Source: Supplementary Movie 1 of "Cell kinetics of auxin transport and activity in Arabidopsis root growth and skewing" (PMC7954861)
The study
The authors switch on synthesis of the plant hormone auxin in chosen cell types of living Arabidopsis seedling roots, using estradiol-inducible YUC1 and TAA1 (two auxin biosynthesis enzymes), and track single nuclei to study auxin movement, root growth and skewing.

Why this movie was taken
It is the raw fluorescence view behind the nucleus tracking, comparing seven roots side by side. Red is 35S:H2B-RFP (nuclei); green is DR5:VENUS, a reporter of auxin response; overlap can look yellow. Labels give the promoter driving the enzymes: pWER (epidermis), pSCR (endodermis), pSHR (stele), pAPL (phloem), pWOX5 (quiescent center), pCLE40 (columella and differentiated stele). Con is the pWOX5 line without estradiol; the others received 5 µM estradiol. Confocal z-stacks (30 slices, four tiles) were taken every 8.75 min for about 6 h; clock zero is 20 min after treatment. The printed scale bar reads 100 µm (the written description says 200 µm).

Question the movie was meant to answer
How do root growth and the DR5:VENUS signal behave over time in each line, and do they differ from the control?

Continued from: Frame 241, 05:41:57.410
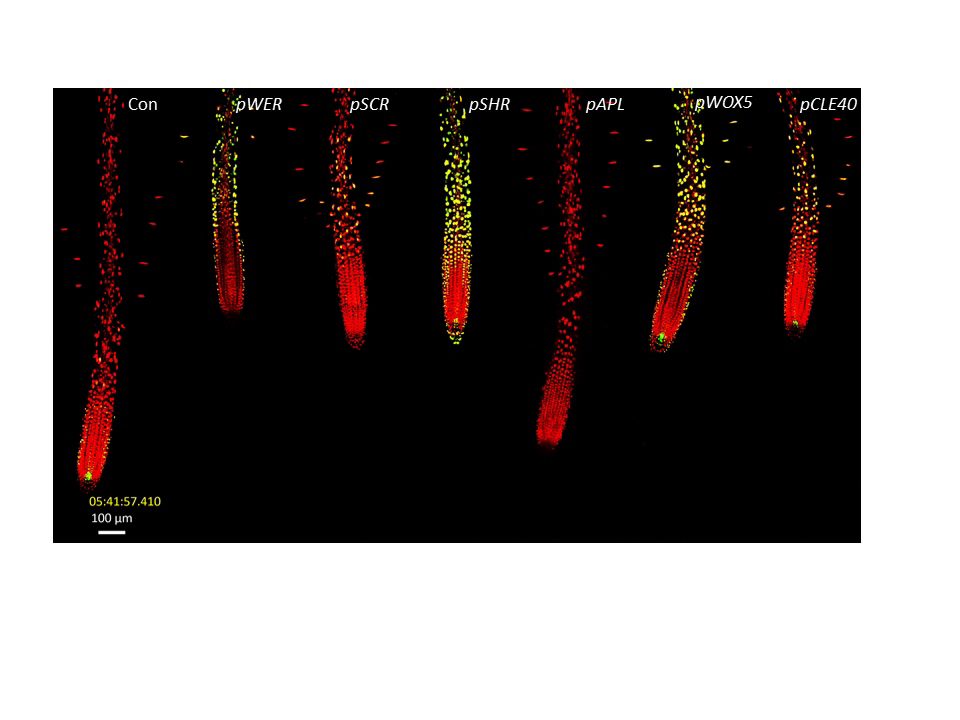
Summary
Root tips advance because cells leaving the meristem elongate, and auxin sets how far. From other work, auxin moves down the stele and returns shootward through outer tissues, and excess rapidly restrains elongation. At first, DR5:VENUS mainly marked the quiescent center and columella. All roots grew through about 73 min after estradiol, with pWER and pCLE40 already slower. By 116 min the treated roots lagged behind Con, which was speeding up. By about 160 min pWER, pSCR, pSHR, pWOX5 and pCLE40 were strongly restrained; only pSCR and pCLE40 later quickened, and only slightly.

Auxin response followed: pSHR's elongation zone from about 143 min, pWER's outer cells from 178 min and its inner cells from about 240 min, weak pWOX5 and pCLE40 signal by 204 min, and pSCR at 230-240 min. Meristem cores stayed mostly unmarked. Reporter-visible response therefore lagged behind inhibition, probably through rapid signaling plus VENUS delay. Over the movie, Con advanced about 750 µm and pAPL about 570 µm, the others roughly 125-250 µm. Hair growth continued where hairs were visible.

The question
The movie answers this partly. Con kept growing and kept DR5:VENUS largely near its tip. pSHR, pWOX5, pWER, pCLE40 and pSCR nearly stopped and gained signal behind the meristem: broad in pSHR, outer first and then weaker inside in pWER, similar in pWOX5 and pCLE40, weakest in pSCR. pAPL slowed mildly, later matched Con, and stayed silent. Frames 01:36 and 02:20 show growth separating; 03:04 to 05:41 show the signal domains. Con and pAPL curved sideways as they grew, and pWOX5 did so earlier, while the other four stayed nearly straight.

One root per line prevents statistical comparison. Con matches only the pWOX5 genotype, so the other lines lack uninduced controls. Depth drift weakens tip-signal comparisons. Absolute distances would double under a 200 µm bar, but that would make these roots about 250 µm wide, so the printed 100 µm bar is more plausible.

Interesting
1. Stele-made auxin activates outer and inner cells of pSHR within about 20 min of each other, whereas epidermal auxin in pWER activates inner cells about an hour after outer ones and more weakly. Radial movement may favor outward flow, or pWER may simply make less auxin. Moderately sure of the pattern, less of the cause, since deep nuclei are dimmer. Test with matched enzyme levels, a ratiometric auxin sensor and PIN or AUX1 mutants.

2. Meristem cores stay mostly unmarked between the tip maximum and responding elongating cells, even when pWOX5 makes auxin beside them, while outer cells flanking the pSHR and pWER meristems do respond. Auxin may bypass the core, or its cells may respond weakly. Fairly sure of the gap. Test by applying auxin uniformly and comparing DR5 with a degradation-based sensor.

3. Probable hair nuclei lie about 430-490 µm from the quiescent center in pSCR and pCLE40, against about 700 µm in Con, yet pSHR shows none in the roughly 730 µm in view despite the strongest response. Differentiation may continue while elongation stops, or auxin may promote hairs directly, but neither predicts pSHR unless its hairs were out of focus. Moderately sure, since Con's distance also shrank. Test by tracking cell age at hair emergence and slowing elongation without auxin.

